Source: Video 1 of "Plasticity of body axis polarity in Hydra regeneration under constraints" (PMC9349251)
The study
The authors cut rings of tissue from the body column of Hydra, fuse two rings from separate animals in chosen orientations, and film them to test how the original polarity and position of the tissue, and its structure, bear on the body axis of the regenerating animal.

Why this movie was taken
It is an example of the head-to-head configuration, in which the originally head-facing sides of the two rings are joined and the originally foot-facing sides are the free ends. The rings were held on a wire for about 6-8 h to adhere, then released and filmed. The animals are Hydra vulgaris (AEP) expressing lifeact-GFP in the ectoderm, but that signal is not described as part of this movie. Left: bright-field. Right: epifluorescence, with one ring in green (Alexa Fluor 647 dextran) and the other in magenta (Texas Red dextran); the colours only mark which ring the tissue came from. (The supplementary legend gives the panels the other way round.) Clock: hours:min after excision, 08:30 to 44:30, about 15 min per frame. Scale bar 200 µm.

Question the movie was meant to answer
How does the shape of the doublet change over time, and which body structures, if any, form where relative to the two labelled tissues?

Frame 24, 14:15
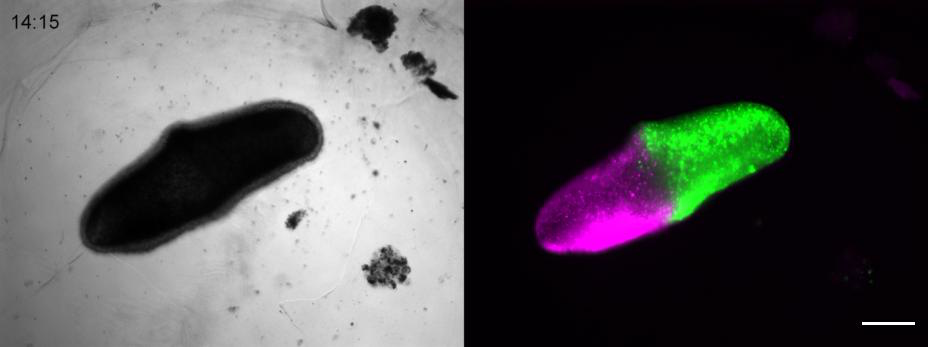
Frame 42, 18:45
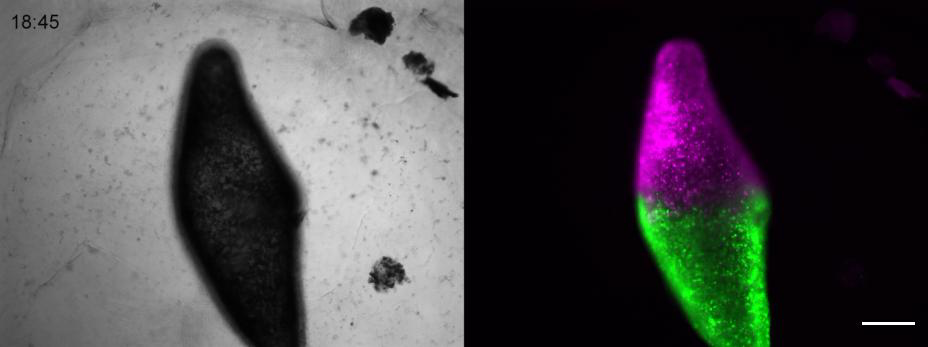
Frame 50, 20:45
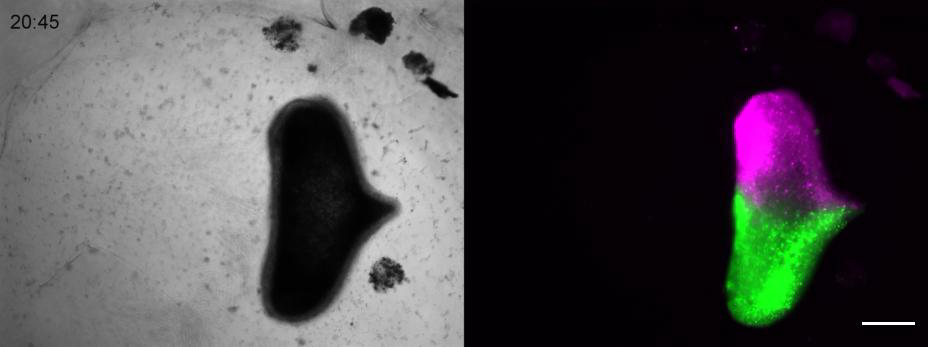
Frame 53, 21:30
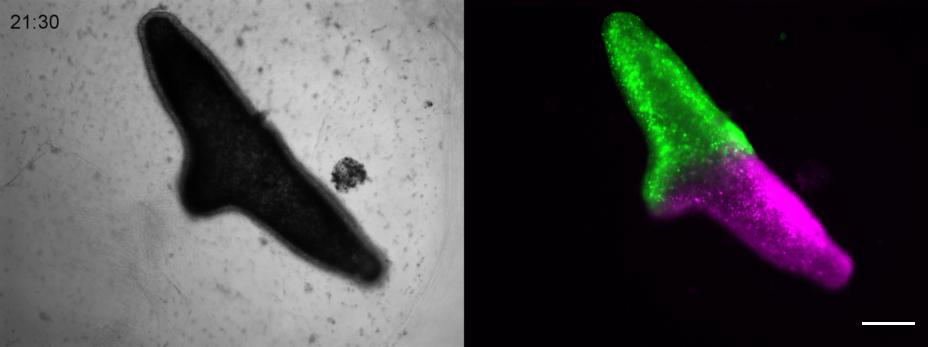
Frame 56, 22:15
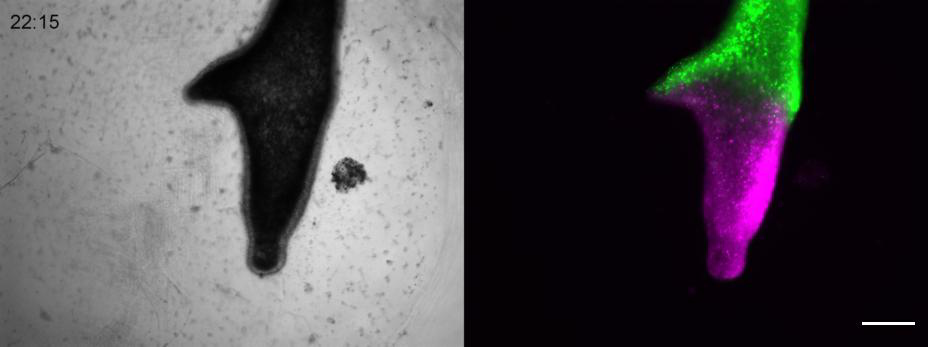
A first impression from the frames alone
A circular head-facing seam makes one lateral arm, at a site marked about 20 h before tentacles. The whole joined circumference was head-facing, yet a shoulder on one flank at 14:15 recurs in every well-oriented extended view, becomes a cone by 20:45, a broad arm by 31:00 and bears tentacle-like processes from 34:30. The bright label strips act as landmarks: the shoulder and later the arm lie on the flank opposite them, so this is probably the same site throughout. No second outgrowth appears. Inference: one site won early and suppressed the rest of the seam, and that choice was made well before recognisable head structures. A graft defect that merely stayed in place is the alternative.

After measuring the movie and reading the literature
Side bump foreshadows head between fused Hydra pieces
In one animal made by joining two Hydra rings at their head-facing ends, a small bump appeared on one side of the join about 14 hours after cutting and, as far as label landmarks can tell, the same side grew into an arm and then the single head about 20 hours later.

A head-to-head Hydra doublet has a ring of head-facing tissue at its waist, yet here makes its head on one side. The first reader proposed that this side is already marked at 14:15, some 20 hours before tentacles, and that it suppressed the rest of the seam. The second half cannot be tested: the movie has no molecular marker, no cells were tracked and nothing was removed. All that follows is one animal.

The observation holds. After correcting the outline for bend and taper, the junction is nearly flat until about 13:00 (median larger-flank residual 1.9 px) and carries a strongly asymmetric bulge from 13:45-14:15 (median 17.6 px, about 66 µm, frames 24-49). It becomes a cone by 20:45, an arm by about 31:00, and bears tentacles from about 34:30-35:45. A brighter magenta strip away from the bulge served as a body-fixed landmark. The bulge lay opposite it in 27 of 27 usable frames to 20:30 (25 with a meaningful difference) and 53 of 56 to frame 83; bend direction does not account for this. Most frames share one orientation, so the real weight rests on two rolls, at 13:45 and 28:30-29:15, where landmark and bulge changed sides together. A rolled view at 20:00 shows both flanks smooth.

Some measurements went the other way. The opposite flank also rises by a few pixels, so the seam widens all round. A cruder metric showed no rank correlation to 20:30, and landmark and arm disagreed in three frames after 31:30, when continuity rests on the arm itself. Before 13:00 the landmark is too weak to trace the site back to release.

The interpretation is therefore partly supported. Early siting is reasonable, since organizers are established by about 12 h after amputation. A contour flaw that merely stayed put is disfavoured by the smooth outline at 12:30, essentially one informative frame. An invisible seam flaw remains open; the authors' wire experiment shows that interface structure matters.

Movie 9, the one other middle-head movie, also makes a junction protrusion, but from about 20 h, so the 14 h onset did not repeat. Four of four edge-head doublets show no growing arm there.

Most of this is in the paper. Figure 1C prints this animal at 22 h with the bulge, Figure 5D shows the protrusion, and the text compares it with budding. In fragments the same principle, a head site identifiable long in advance, has been shown with labelled cells. What remains new is small: the onset near 14 h and a constant flank, in one animal.

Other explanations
(1) Graft flaw that persists and biases the site (about 22%). For: a wire left transiently at the interface raised middle heads from 66% (96/145) to 86% (24/28) in the paper, so local seam structure matters. Against: no stable contour flaw in elongated views before 13:00; the landmark-in-profile evidence is essentially one frame (17). An invisible flaw is not excluded, and it could be the cause of the favoured explanation.
(2) Shoulder is only a bending or contraction fold, and the arm arises independently on the same side (about 4%). For: a kink at 11:30 (frame 13) is bend related. Against: persistence across contraction states and rolls after bend correction, and steady growth.
(3) Different circumferential sites early and late (about 4%). For: landmark disagreement in frames 54, 68, 75, and in 93, 94, 97 by the first metric. Against: 27/27 and 53/56 agreement and two rolls.
(4) Imaging, saturation or display artefact (<1%): the bulge is in bright-field as well.

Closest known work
Nearest: PMC9349251 (source, opened): same animal and outcome; bud-like protrusion and defect at the seam becomes the head. Left as new: the onset near 14 h and the constancy of the flank, in one animal.
PMC11925399 (opened, passages): in regenerating fragments, actin foci seen from the onset of regeneration mark the future head, cells labelled at 6 h are found there at 26 h, and local stretching occurs there; same principle (head site identifiable long before head structures), different geometry (folded fragment with an inherited focus, not a seam).
PMC8049744 (opened, passages): organizers established by about 12 h after amputation; generic injuries can induce ectopic heads; bears on timing and on the wound-bias rival; no ring doublets in the passages read.
Not opened, search abstracts only: PMC5576072 (Hydra bud evagination), PMC8872179 (frustrated folded strips), PMC11740953 (extra actin defects with extra heads).

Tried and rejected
First bulge metric (local second difference) mixed bend with bulge: rank correlation with the landmark 0.05-0.08 (p>0.7) in frames 19-50, although 18/19 strong frames agreed in sign; pre-19 frames gave 0/4 agreement and frames 53-100 31/36. It was replaced by bend- and taper-corrected residuals. Controls at ±0.22 body length overlap the bulge and mostly turn negative beside it, so they are not a clean noise floor; pre-13:00 frames and other movies were used instead. The site could not be traced back to release because the early landmark is weak. The 11:00-11:45 kink was rejected as an earlier shoulder: two-sided after bend correction (10.3/10.3 px in frame 13). Lateral inhibition could not be tested. Automated measurement was not applied to the confocal movies.

